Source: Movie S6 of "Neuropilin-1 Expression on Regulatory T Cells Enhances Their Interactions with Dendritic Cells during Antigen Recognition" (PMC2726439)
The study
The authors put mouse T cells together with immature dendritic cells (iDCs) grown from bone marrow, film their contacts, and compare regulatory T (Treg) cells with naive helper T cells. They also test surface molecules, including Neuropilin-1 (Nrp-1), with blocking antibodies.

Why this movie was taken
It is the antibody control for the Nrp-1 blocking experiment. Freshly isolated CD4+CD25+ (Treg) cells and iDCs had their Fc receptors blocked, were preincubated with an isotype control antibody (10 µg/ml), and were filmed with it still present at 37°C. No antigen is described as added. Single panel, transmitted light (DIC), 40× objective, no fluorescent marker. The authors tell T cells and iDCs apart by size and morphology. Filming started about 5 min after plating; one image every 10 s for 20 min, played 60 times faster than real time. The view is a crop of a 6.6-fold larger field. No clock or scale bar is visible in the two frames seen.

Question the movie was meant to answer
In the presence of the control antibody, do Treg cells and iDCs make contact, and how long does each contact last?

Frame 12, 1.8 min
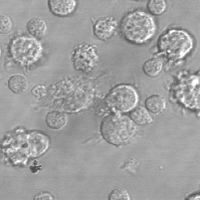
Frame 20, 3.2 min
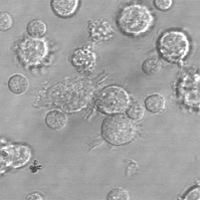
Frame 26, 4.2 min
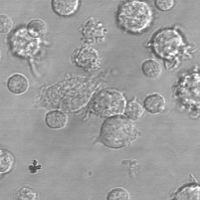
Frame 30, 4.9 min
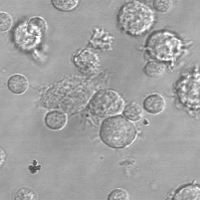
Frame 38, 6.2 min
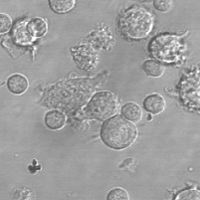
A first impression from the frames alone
Two iDCs orbit their Treg partners, both in the same rotational sense. Seen: each contact site travels round the Treg cell while the Treg cell stays nearly in place. The upper-right iDC starts above and to the right of its Treg cell (about 1.7 min), is above it by 8.7 min, upper-left by 10.8 min and left by 15 to 20 min. The upper-left iDC starts below its Treg cell, lies to the lower right by 9.6 min, to the right by 10.8 min and above it by 15 to 20 min. Both paths run counterclockwise and cover very roughly 130 to 180 degrees. The notes record swinging and pivoting separately but not this shared long path. Inference: the bond may slide over the Treg surface, so the T cell acts as a pivot and much of its surface is sampled without release. Two pairs cannot establish handedness, and an iDC simply passing an obstacle is a real alternative.

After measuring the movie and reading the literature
Two dendritic cells creep around stationary T cells
Two of two named dendritic cells travelled about 140 to 160 degrees around a nearly motionless regulatory T cell while staying near it, but the shared direction is no more than chance could give, and it was not shown that a bond slid over the T cell.

The bond between iDC and Treg cell was not shown to slide. The rolling test was inconclusive, gaps argue against continuous contact in one of the two pairs, and a full-field count is impossible because the movies are crops. What is seen is narrower.

In 2 of 2 named pairs the iDC travels far round a nearly still T cell. The upper-right iDC goes from 47 to 184 degrees and the upper-left from -104 to +54, both counterclockwise overall, while the T cells move 2 and 4 pixels (frames). Reading error of 2 pixels changes the totals by 7 to 10 degrees.

The motion is less tidy than first described. The upper-right iDC waits near 60 degrees for six minutes, sweeps most of its arc in frames 46 to 81, then slows. The upper-left iDC first goes about 45 degrees the other way, overlapping the T cell in projection, then swings about 197 degrees and parks.

Adhesion is plausible but untested. Both iDCs linger beside their T cell for minutes, and short projections reach the upper-right T cell. Against it, a narrow gap often separates that pair after about frame 53; bending round an obstacle needs no bond; and one iDC passing a dark bead-like particle covered 99 degrees, though on a nearly straight, short track.

Handedness is not supported. Of 7 hand-picked pairs in 4 movies, 5 turn counterclockwise and 2 clockwise, about what chance gives (p about 0.45; a check, frames). The clearest opposite case is one pair in the anti-Nrp-1 movie (-136 degrees), though its T cell also moved 15 pixels. The two pairs with MHC class II-deficient iDCs went opposite ways, without established contact. One anti-Nrp-1 pair shows that a large arc can occur with the antibody present; it says nothing about frequency.

The source paper already reports that both cells move, that few Treg cells migrate on ICAM-1, and that iDC extensions grabbing T cells are probably the main route to contact. Its Fig. 1A appears to show this very field with other T cells traced. It plots contact durations and T cell paths, not the iDC's route. Literature searches gave no direct description, mostly from abstract openings.

I conclude that these two iDCs crept around nearly still Treg cells, perhaps tethered, with no demonstrated preferred direction: a modest extension of known behaviour.

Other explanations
1. Unbound obstacle avoidance followed by a pause (about 0.3). FOR: 1 of 1 passages by a dark bead-like particle in S3 gave -99 degrees; gaps in the upper-right pair; volume exclusion bends paths. AGAINST: the bead passage was short and nearly straight (net/path 0.96), whereas both main iDCs lingered for minutes; projections reach the upper-right T cell.

2. Treg rolling with a fixed contact patch (about 0.25, compatible with the main account). Test inconclusive: contacted T cells lose texture (lag-3 peak correlation 0.37 and 0.42; zero-shift 0.10 and 0.06), although synthetic 3-degree rotations were recovered. Another T cell, 'lowT', also decorrelated (0.42, 0.17), so the loss is not proof of rolling.

3. Shared handedness (below 0.1). FOR: 2 of 2 named pairs, 3 of 3 in this movie, 5 of 7 overall are CCW. AGAINST: p about 0.45 for 5 of 7; 2 of 7 clockwise; upper-left iDC reversed. Not supported, not excluded by this sample.

4. Drift, flow or focus (below 0.03): iDCs move in different directions while T cells and debris stay still.

5. iDC passing over or under the T cell: likely for the upper-left pair in frames 26-48, a part of the motion only.

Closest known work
Nearest opened: PMC2726439, the source paper. Same: long Treg-iDC contacts, moving iDCs, extensions that grab T cells. Left as new: only the measured angular path of two iDCs round two still Treg cells.

PMC4855688 (opened by keyword only): in vitro time-lapse of T-DC contact duration; passages seen describe no orbit.
PMC5404712 (opened by keyword only): DC actin and synapse stability; passages seen describe no orbit.

Abstract openings only: PMC5775504 (durable contacts in a motile kinapse mode; there the T cell moves), PMC10110959 (immature BMDCs switch migration modes; fits pause-sweep-pause), PMC10942803 and PMC6527183 (chirality of myoblasts and endothelial cells).

Searches found no paper on a DC orbiting a T cell; the open-access title and abstract search is limited.

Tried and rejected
Automatic iDC tracking by texture: off-centre in several overlays, used for sign only.
Polar cross-correlation for Treg rolling: cannot tell.
Shared handedness: not supported, 5 of 7 CCW.
Straight fly-by as the full account: disfavoured for the two named pairs.
Claim that such arcs occur without MHC class II in contact: dropped, contact not established there.
Not done: unbiased full-field count, scale in micrometres, measurement in S2 and S4.

